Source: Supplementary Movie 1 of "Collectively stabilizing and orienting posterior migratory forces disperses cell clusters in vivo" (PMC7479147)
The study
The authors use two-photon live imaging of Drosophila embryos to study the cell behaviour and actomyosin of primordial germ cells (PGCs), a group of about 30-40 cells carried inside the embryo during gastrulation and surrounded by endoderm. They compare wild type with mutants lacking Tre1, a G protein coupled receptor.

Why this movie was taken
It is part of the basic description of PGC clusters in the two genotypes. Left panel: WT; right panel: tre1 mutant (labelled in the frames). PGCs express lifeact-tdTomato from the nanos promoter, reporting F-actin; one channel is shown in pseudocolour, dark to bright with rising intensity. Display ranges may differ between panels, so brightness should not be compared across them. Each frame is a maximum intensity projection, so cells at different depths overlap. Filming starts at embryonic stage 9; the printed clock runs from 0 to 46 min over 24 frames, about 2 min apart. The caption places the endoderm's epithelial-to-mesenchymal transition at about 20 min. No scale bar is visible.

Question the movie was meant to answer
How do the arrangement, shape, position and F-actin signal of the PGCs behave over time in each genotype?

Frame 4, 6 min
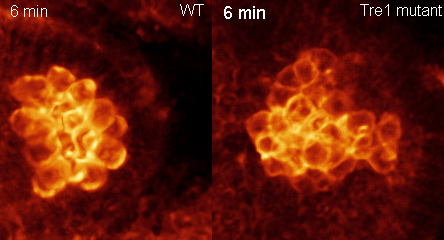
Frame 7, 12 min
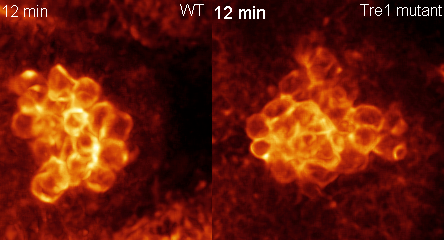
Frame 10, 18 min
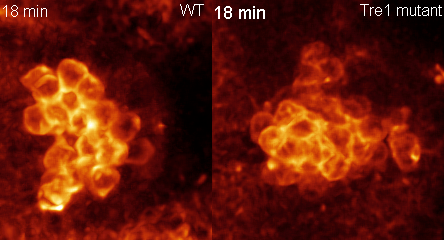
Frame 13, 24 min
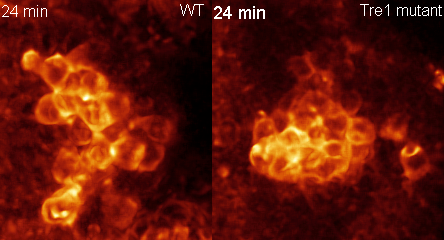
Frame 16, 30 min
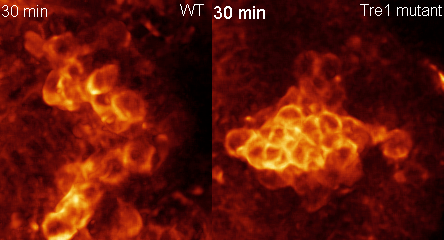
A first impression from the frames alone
The wild-type rosette splits along one plane into two groups before most cells scatter. Seen: the cluster does not disperse evenly in all directions. One flank indents from about 12 to 18 min, the cluster becomes C-shaped, narrows to a waist at 24 min and separates into two similar-looking groups by 26 to 30 min. Radial polarity alone would predict isotropic dispersal. Known: PGCs later sort into two bilateral groups. Inference: the plane may match the embryo midline, so bilateral sorting could begin inside the pocket. Alternatively, an endoderm fold may wedge the cluster apart.

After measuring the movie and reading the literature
Germ cell cluster opens into a C
In 4 of 4 normal fly embryos filmed from a compact stage, the germ cell cluster opened into a C facing one constant side of the image, and in one of them the C also broke for a while into two roughly equal groups; why it opens that way was not tested.

What could not be tested comes first: there is no marked midline, no 3D stack, no endoderm marker in Movie 1 and no tracking to the gonads. The reader's claim about left/right sorting therefore cannot be judged here.

The shape change is there. In the wild-type embryo of Movie 1 the left edge of the cluster's middle moves from 18 to 86 px in 30 min while its upper and lower edges move much less, and solidity falls from 0.93 to 0.63 by 28 min. At 28-32 min the brighter cells form two nearly equal bodies (5103 and 4950 px at 28 min). This break is fragile: it appears in 8 of 24 frames, at no more than 3 of 5 thresholds, never at the lowest threshold, and dim cells bridge it again. The 24 min waist is visible by eye but not in my width measure. Several cells have already left, and by 46 min there are more than two groups. Published z-slices show the notch but none covers the gap.

The other movies separate the two features. The C recurs, facing image left, in 5 of 5 other movies, and opens from a compact start in three (Movies 5, 18, 19); 0 of 2 tre1 panels show a left-facing notch. A lasting equal split recurs in 0 of 5 other wild-type or control panels, and once in an E-cadherin overexpression panel. Most of these are single slices or short, so only Movie 5 is a fair comparison.

My preferred account, about 65%, is that cells move towards a one-sided cup. In Movie 5, 0 of 21 moving tracks end to the left and 18 of 21 keep their upper or lower side. Movie 12 shows cells lining a curved epithelium. Against it: only 6 of 23 tracks are complete, drift was not removed, 5 of 21 run against the radial direction, and tissue in Movie 12 drifts right by about 20 px, so bulk movement may contribute (about 20%). Sorting inside the pocket stays at about 10%: embryos lay dorsal up, but a symmetric cup predicts the same axis.

The source paper draws the cup and the C (Figs 1a, 3d) and shows crescents (Figs 5a, 6d); I found no statement of the split. A review places the division into lateral clusters after crossing the endoderm. Renault 2010 could not be opened. What remains is a mostly ordinary shape change with one untested question: whether pocket shape biases side.

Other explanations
1. Bilateral sorting begins inside the pocket, about 10%. Needed tests: marked midline, 3D tracks, gonad fate; none can be run here. For: embryos were glued dorsal up and Fig. 5f labels anterior as right at stage 11, so a horizontal gap could lie near the midline; 18 of 21 Movie 5 tracks keep their vertical side. Against: no lasting equal split in 0 of 5 other WT/control panels; the apex stays occupied in Movie 5. A cup symmetric about the midline predicts the same axis, so orientation does not discriminate.
2. Bulk tissue movement or an endoderm fold reshapes the cluster, about 20%. For: rightward drift of tissue in Movie 12 (left tissue up to about 19 px, wall region about 21 px) and of tracks in Movie 5. Against: similar shifts on both sides give no sign of relative wedging; 2 of 2 tre1 panels lack the notch. The optical flow had no positive control, so it excludes nothing.
3. Projection, depth or bleaching as the main cause of the C, under 5%: the notch is in single slices. For the two-group gap in Movie 1, dim bridging cells make this rival stronger.
4. Chance breakage at a thin neck explains the binary gap in one WT embryo and is compatible with the main explanation.

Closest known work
Nearest opened: PMC7479147 (source): outward migration and the C-shaped arrangement. What is left as new is small: the constant left-facing opening measured in 5 WT/control panels, and a transient two-way break in 1 WT embryo.
PMC12752509 (2025 review, passages opened): germ cells split into two lateral clusters once across the gut endoderm; CNS wunen acts in bilateral sorting after crossing; hindgut wunen keeps cells in the pocket. Same: two groups. Different: placed after exit; here the gap appears while many cells still seem in the pocket (not verified with a wall marker).
PMC7716568 (passages opened): split into two groups during active migration; the matched passages mention no in-pocket split.
PMC13273321 (opened by word search only): no match for bilateral, midline, crescent or similar.
PMC2867317 (Renault 2010, dispersal and bilateral sorting): tried, not in the open collection; unread and possibly decisive for novelty.

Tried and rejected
Balanced two-way split at five thresholds in nine panels: sustained only in Movie 1 WT and Movie 18 Ecad, so rejected as a WT rule. Width-valley measure: does not show the 24 min waist; before 20 min its minima often lie at window edges. Optical flow for endoderm wedging in Movie 12: both regions shift alike, no positive control, uninformative. Otsu masks of Movie 12 after 16 min include endoderm. tre1 tracks: 2 of 16 reached the end, so no WT/tre1 track comparison is claimed. Strictly radial movement: 5 of 21 moving WT tracks run against it.

